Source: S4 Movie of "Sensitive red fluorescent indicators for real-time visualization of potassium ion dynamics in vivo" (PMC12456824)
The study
The authors engineer two red fluorescent protein sensors for potassium ions, RGEPO1 (placed on the outer cell surface) and RGEPO2 (placed in the cytoplasm), and test them in cultured cells, brain slices and mice.

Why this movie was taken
It is part of testing whether potassium and calcium can be imaged together inside the same cells. Hippocampal neurons from newborn mice, grown in culture, make both sensors in the cytoplasm and are briefly exposed to 30 mM KCl, a standard way to depolarise neurons; the KCl is then washed out. The times of addition and washout are not marked in the frames provided. Left panel: GCaMP6f (green, brighter when calcium rises). Right panel: RGEPO2 (red, brighter when potassium rises). Wide-field microscope, 20–25 °C; the two colours were acquired separately because blue light can itself alter the red signal. The printed clock runs from 0 to 520 s. Scale bars 20 µm.

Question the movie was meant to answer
Do calcium and potassium signals inside neurons change when KCl is applied, in what direction and with what timing?

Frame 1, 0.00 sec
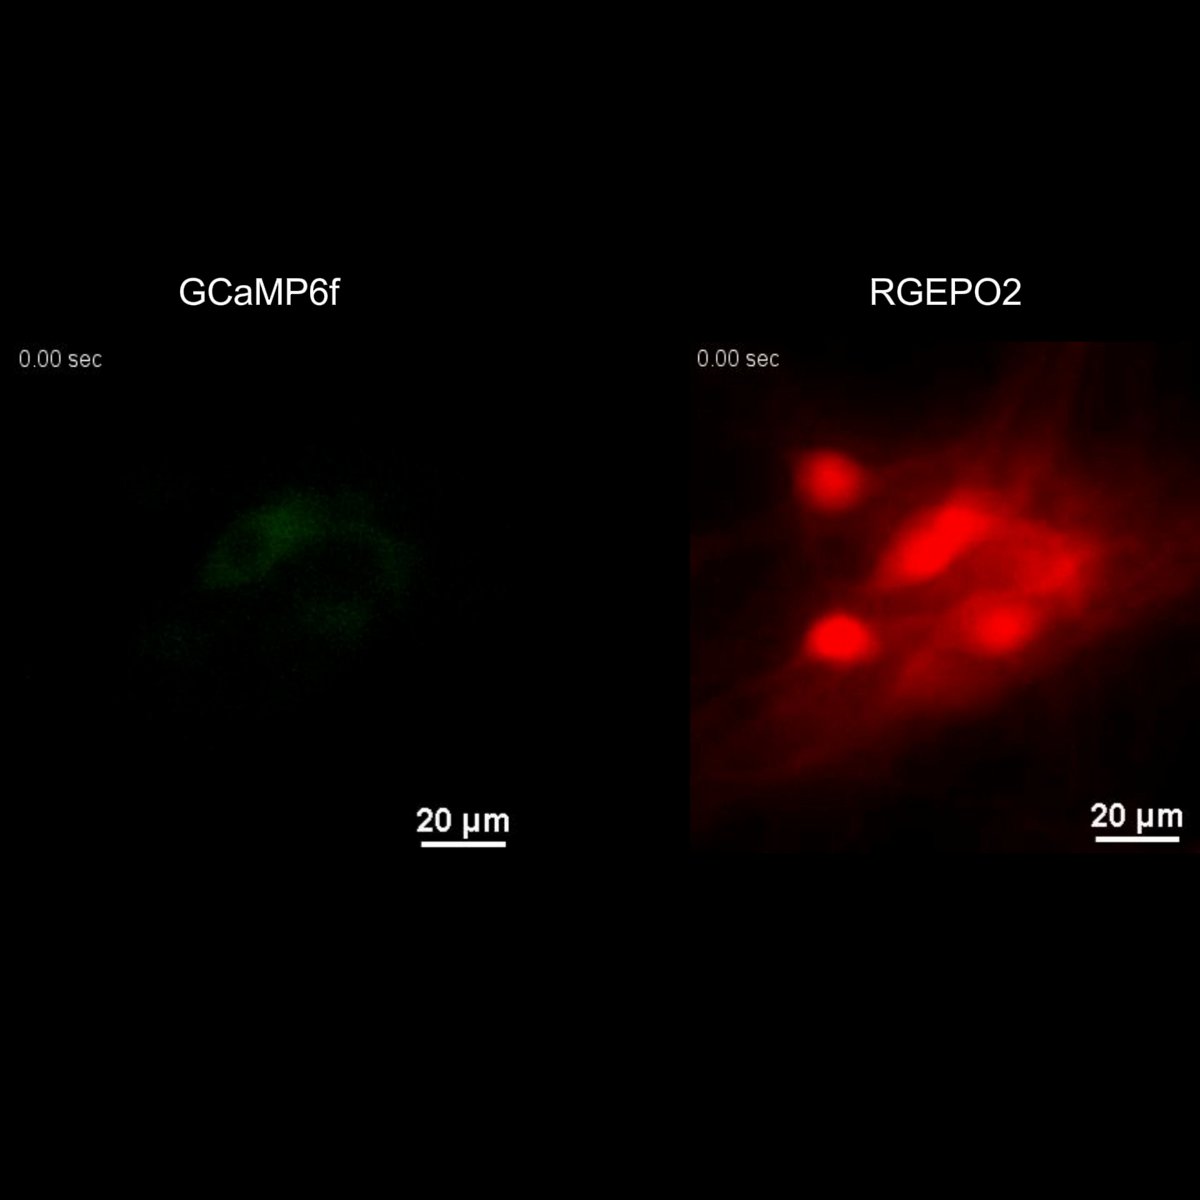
These cultured hippocampal neurons appear to be at rest, with low cytosolic calcium and potassium-rich cytoplasm. In neurons generally, the Na⁺/K⁺-ATPase keeps potassium near 140 mM inside against a few millimolar outside, while pumps and exchangers hold calcium near 100 nM against millimolar levels outside. Raising external KCl to 30 mM should shift the potassium equilibrium potential from roughly −90 to −40 mV, depolarising the membrane and opening voltage-gated calcium channels. Calcium should therefore rise, but the direction for internal potassium is less obvious: open potassium channels and firing let it leave, while the pump, and potassium entry together with chloride, bring it in.

GCaMP6f is barely detectable, strongest in one elongated soma where it surrounds a darker oval, probably the nucleus, from which this sensor is usually excluded. A fainter arc of GCaMP6f marks the neighbouring cell. RGEPO2 brightly fills several clustered somata, apparently including their nuclear regions, and reaches into the surrounding processes. The two compact round cells are bright with RGEPO2 but nearly dark with GCaMP6f, from low calcium, low GCaMP6f expression, or both. Since brightness also depends on sensor amount, and the brightest somata may be near display saturation, this frame gives a baseline rather than ion concentrations.

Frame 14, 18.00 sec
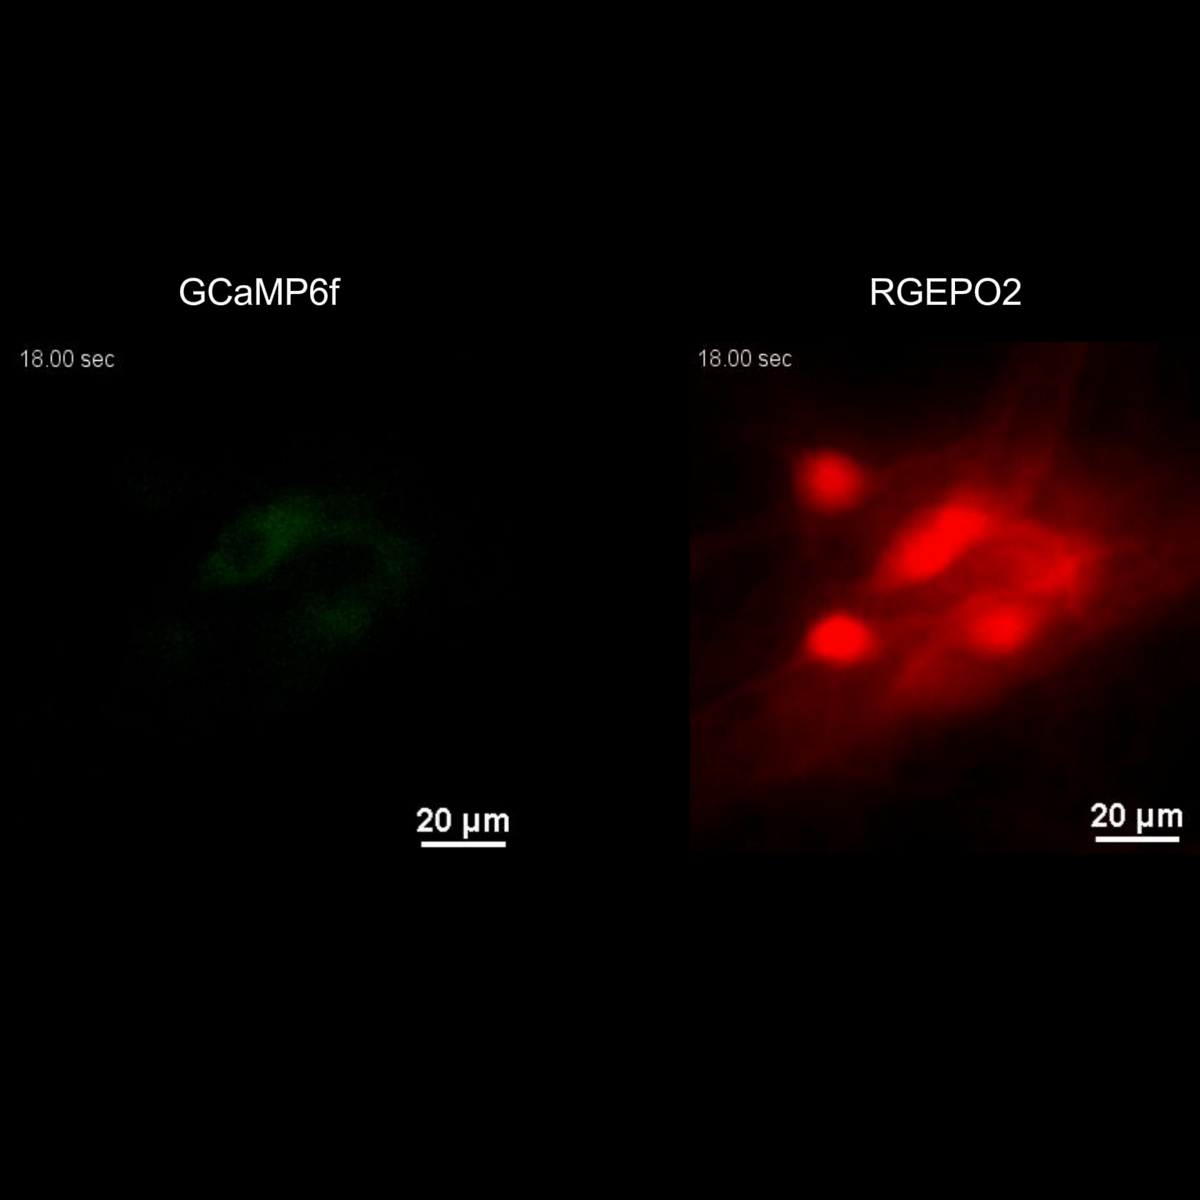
The neurons stay at rest through these 18 s, with no sustained calcium rise and no clear shift in cytoplasmic potassium. GCaMP6f remains barely above background, and most somata vary only as much as they flicker between neighbouring images. The exception is the lower soma of the cluster, which brightens by about 40% in the image at 18 s while the elongated soma hardly changes. A small spontaneous calcium transient could do this, but one dim image is weak evidence. RGEPO2 holds steady in somata and processes.

Depolarisation by 30 mM KCl normally opens voltage-gated calcium channels within milliseconds and lifts GCaMP6f within about a second, in all cells together, so the KCl has probably not yet reached these cells. The steady signals suggest that pumps and leaks are in balance. Isolated action potentials could still pass unseen, because their calcium transients are small and can decay between images 2 s apart. This stretch therefore serves as the baseline for judging later changes.

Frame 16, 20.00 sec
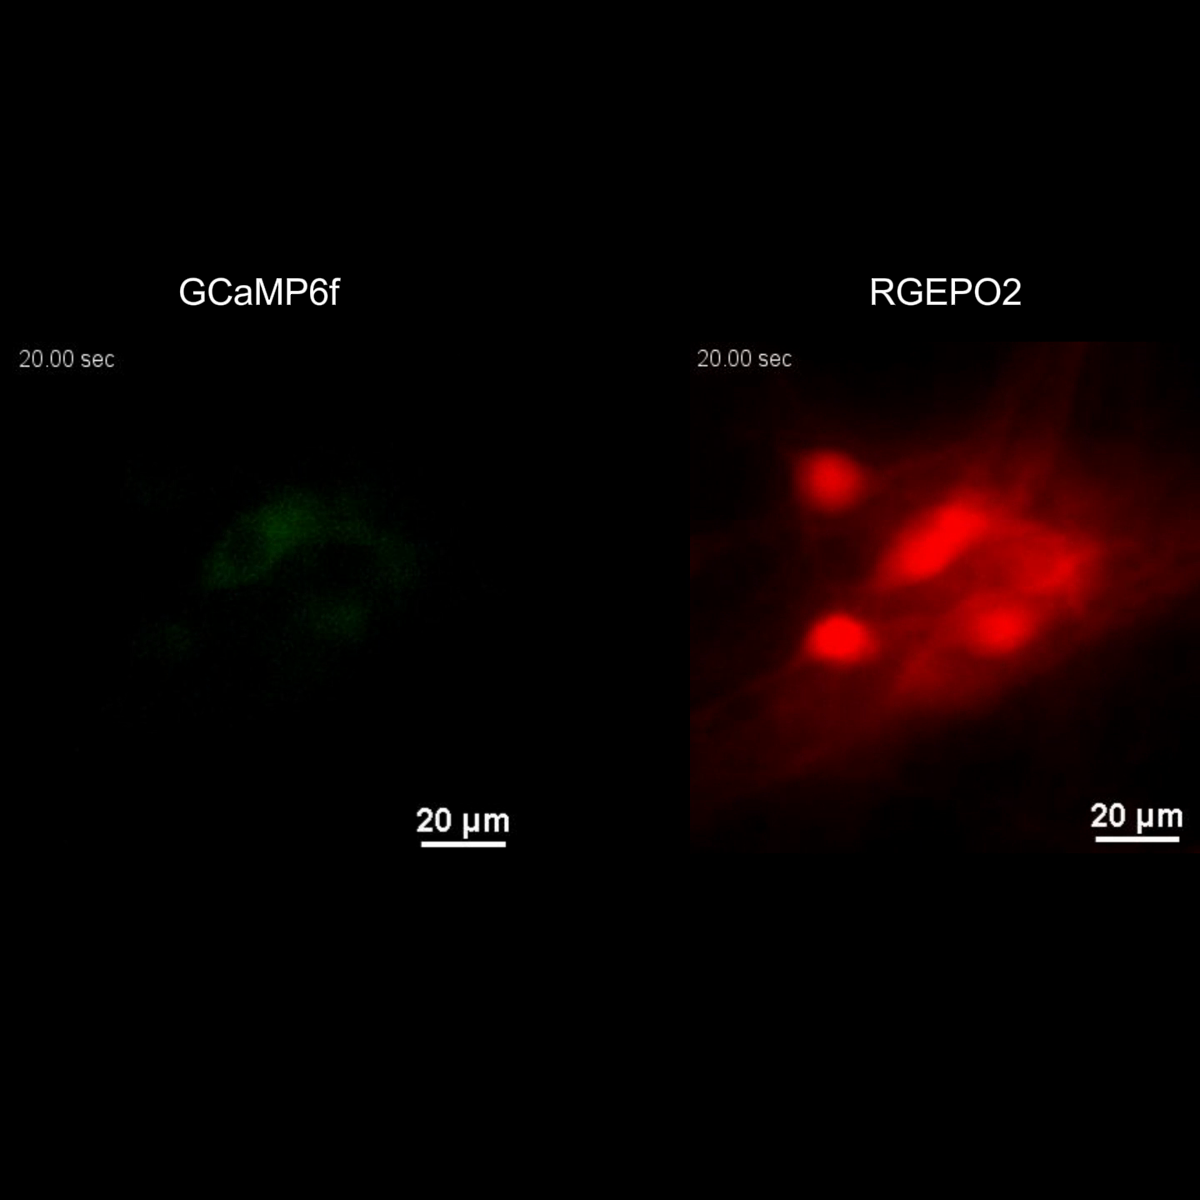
The neurons remain at rest over these 2 s, with no sign that KCl has depolarised them. Depolarisation should raise calcium in several cells nearly together, yet GCaMP6f stays just above background in the elongated soma and its neighbours. The lower soma, slightly brighter at 18 s, falls most of the way back by 20 s. That is how a brief, small calcium transient would be cleared, although the signal is too dim to be sure of it.

RGEPO2 also keeps its pattern but dims by about 4% across cells and surroundings alike within the one interval. A change shared by every structure fits brightness flicker better than potassium leaving particular cells. In neurons generally, a single action potential moves too little potassium to dent the large pool in a soma, so a real fall would probably need sustained efflux, and nothing here suggests that has begun.

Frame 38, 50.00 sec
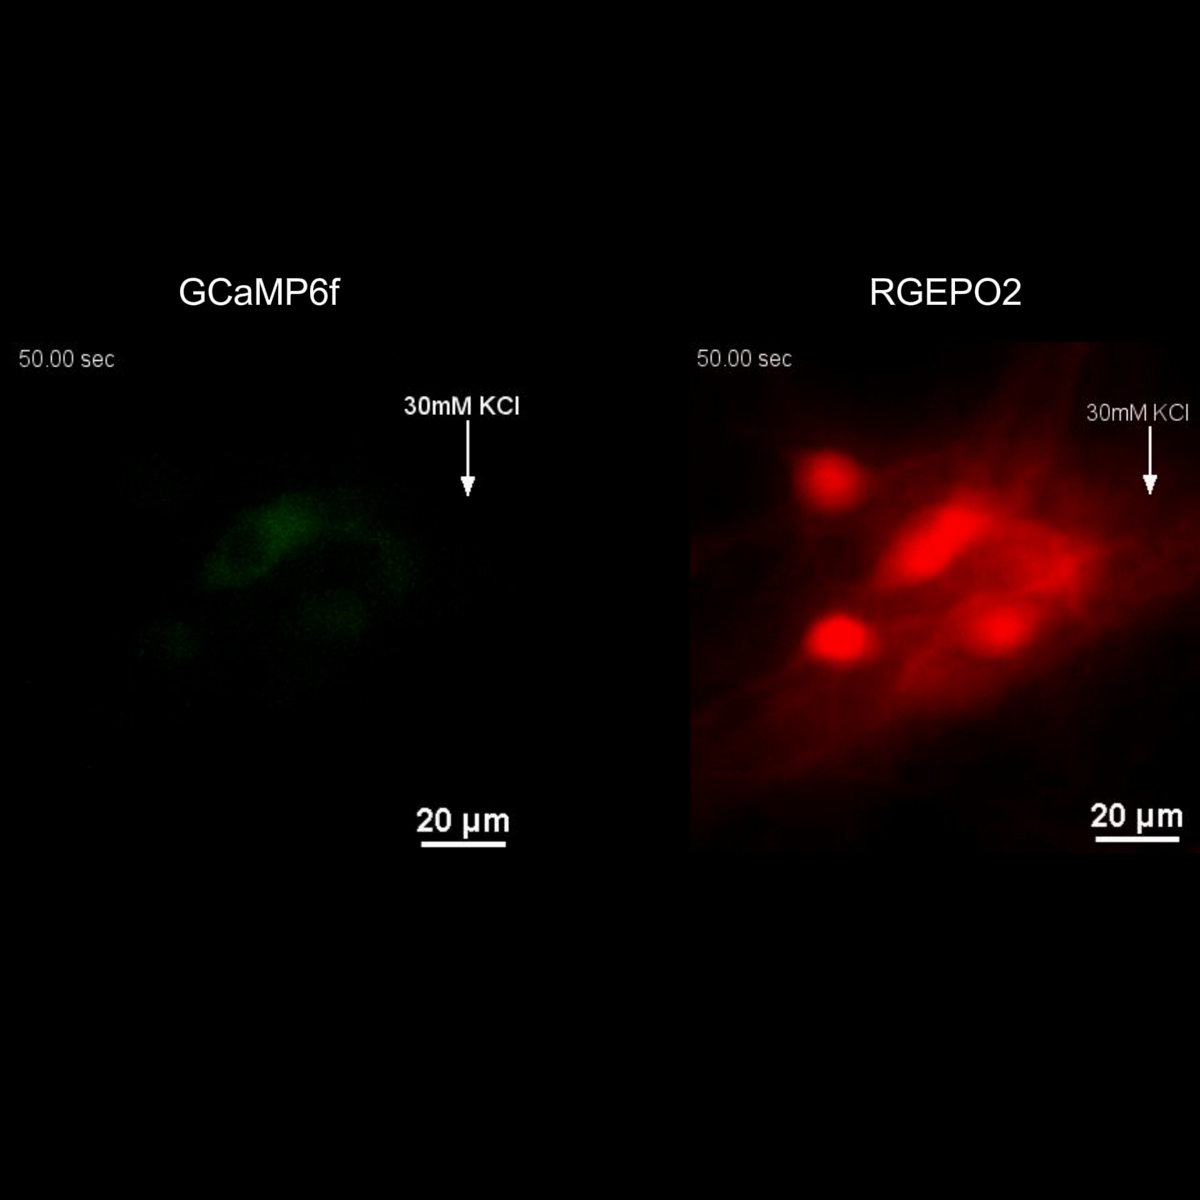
The neurons are still at rest as the 30 mM KCl label appears, so the stimulus is now marked but no cell has visibly responded. GCaMP6f stays just above background around the nucleus of the elongated soma and in its neighbours, with no shared rise in calcium. The label was absent at 44 s. Since strongly depolarised neurons normally admit calcium almost at once, the added potassium has probably not yet mixed into the fluid at their membranes, or this image was taken just before it arrived. A slow, subthreshold depolarisation would also be invisible here.

RGEPO2 keeps the same pattern in somata and processes, so cytoplasmic potassium shows no clear gain or loss. The slight dimming noted earlier has not progressed, which argues against steady efflux or strong bleaching, although near-saturated somata could hide small changes. The calm before the label makes any abrupt, shared change after it easier to attribute to KCl.

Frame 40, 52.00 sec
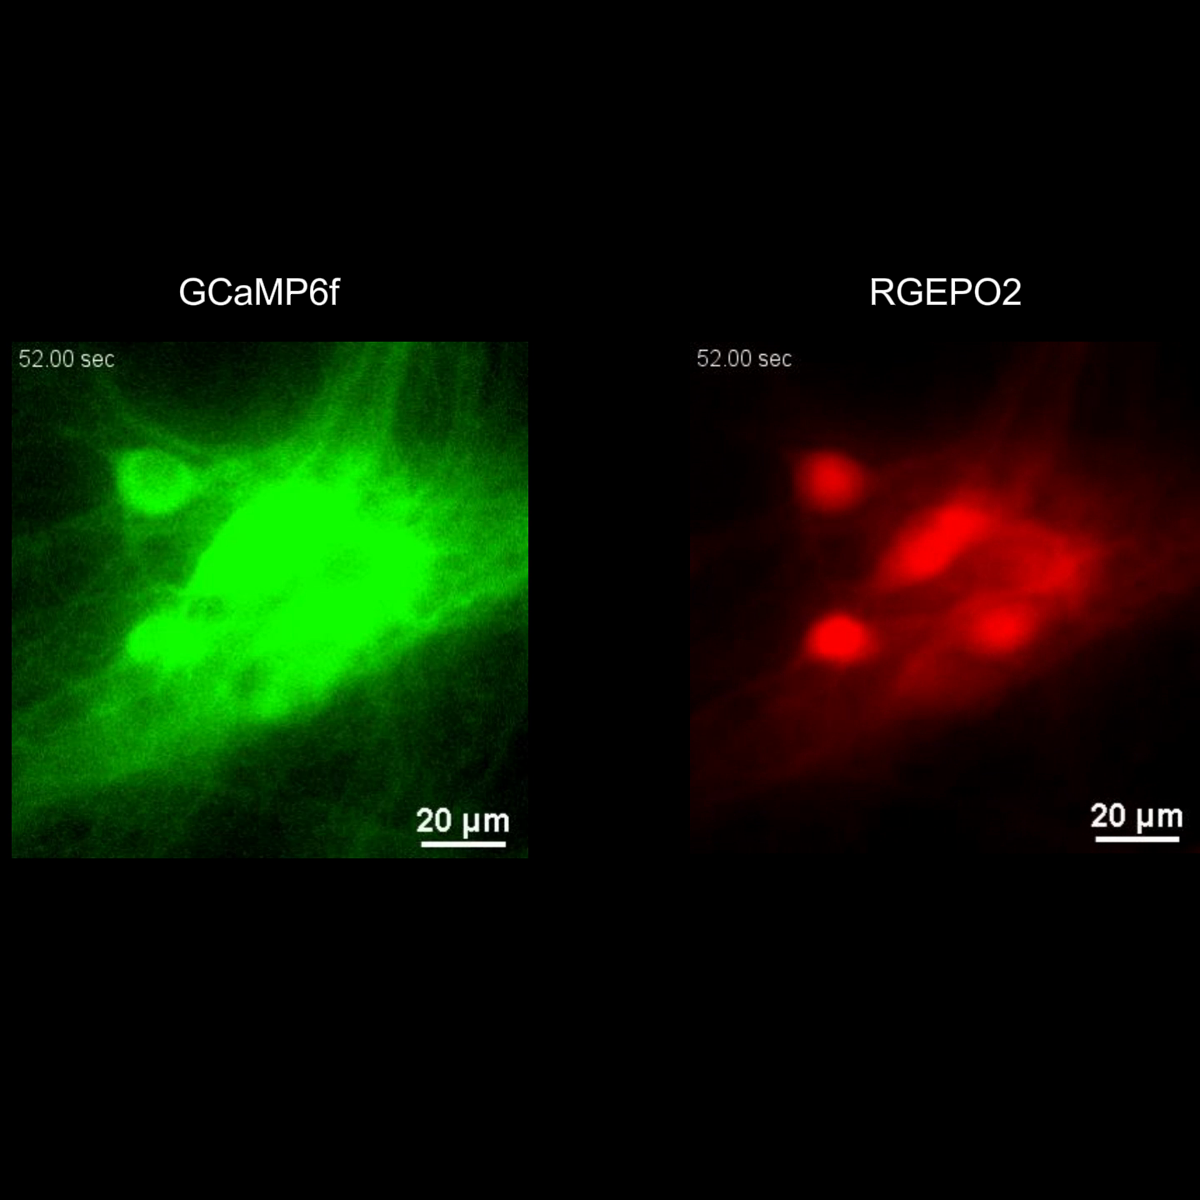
The 30 mM KCl has now evidently reached the neurons and depolarised them, because calcium rises across the whole group within one 2 s interval. GCaMP6f goes from barely visible to display saturation in the central somata and also lights the processes. A rise this fast and shared fits voltage-gated calcium channels opening together, probably aided by glutamate release and NMDA receptors. Saturation hides the peak and which cell led. The compact round cells also brighten, so they do carry GCaMP6f and their earlier darkness was at least partly low calcium.

RGEPO2 does not change at this step in somata, processes or haze, to within about 1%, so the calcium surge has no immediate potassium counterpart. That fits the size of the two pools: little calcium is needed to fill GCaMP6f, whereas a soma holds far too much potassium to lose a visible fraction in 2 s. High external potassium also weakens the outward driving force. In cultured cortical neurons given 30 mM potassium, other sensors showed no fall in internal potassium, or a rise of about 9% (PMC6331434).

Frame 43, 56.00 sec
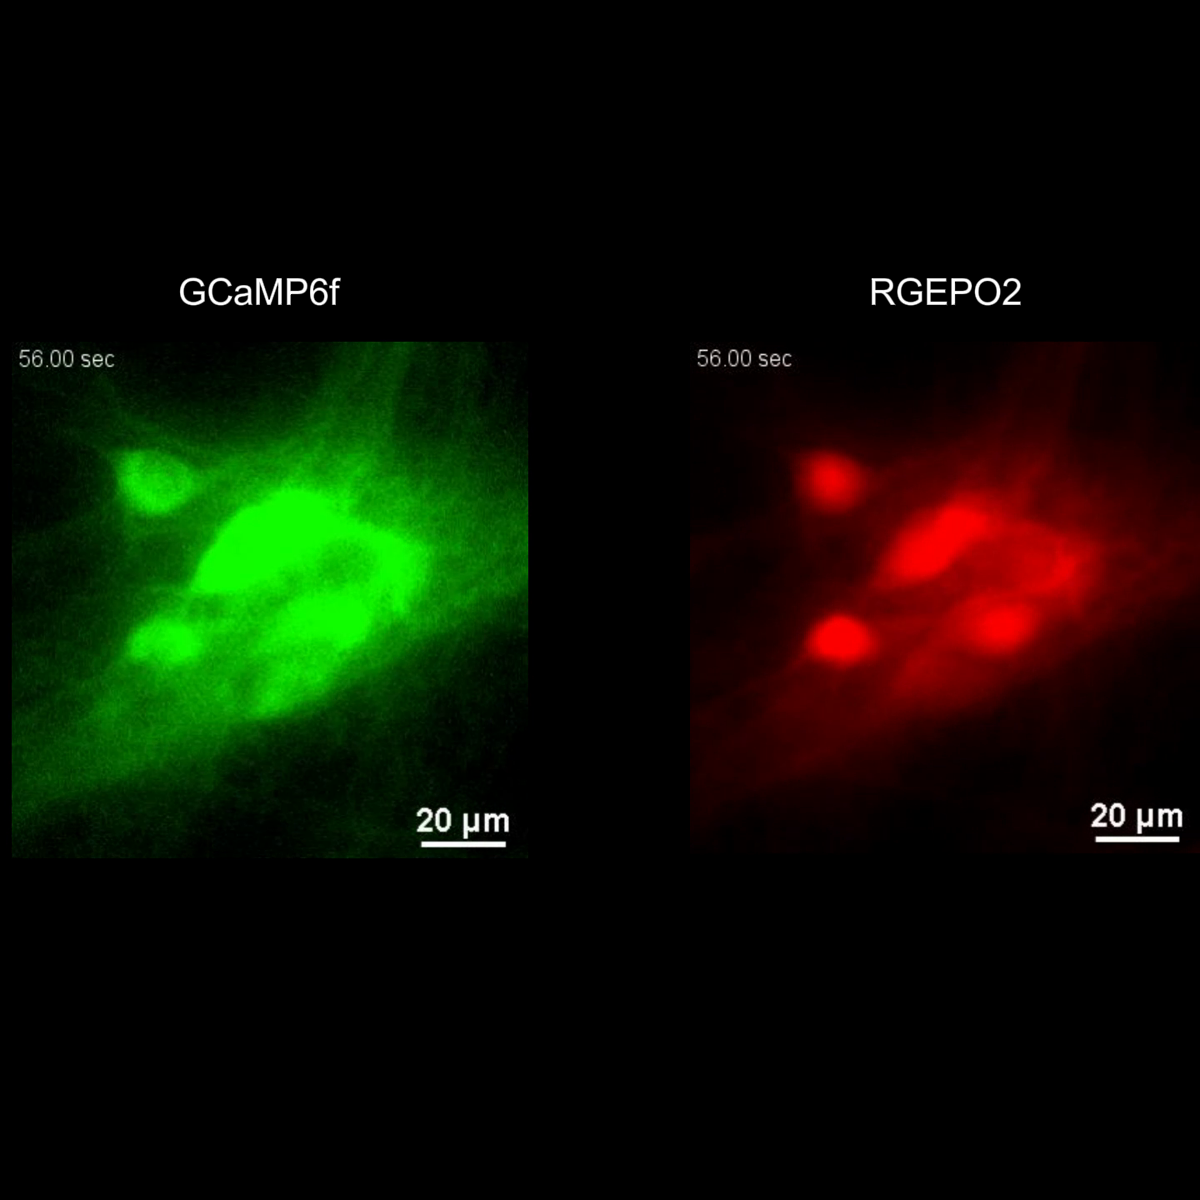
The neurons are now passing their calcium peak, although not all parts turn at once. GCaMP6f in the processes and neuropil is already falling by 54 s, while the upper compact cell still rises slightly before dimming by 56 s, where the neighbouring cell's darker nuclear region reappears. The elongated soma remains saturated, so its decline is hidden. Thin processes normally clear calcium faster because of their high surface-to-volume ratio, though less out-of-focus light could contribute. Entry has probably slowed as calcium channels inactivate and glutamate receptors desensitise, while pumps, exchangers and mitochondria remove calcium. Falling KCl could do the same: the label is gone, but that does not establish washout.

RGEPO2 rises a little rather than falling, by about 5% in the central somata and 10% in processes and haze, but not in the compact cells. Potassium entry with chloride could raise it. Yet the gain is largest in haze and absent from compact cells, so a small focus shift as fluid was added is at least as likely. There is still no sign of potassium loss.

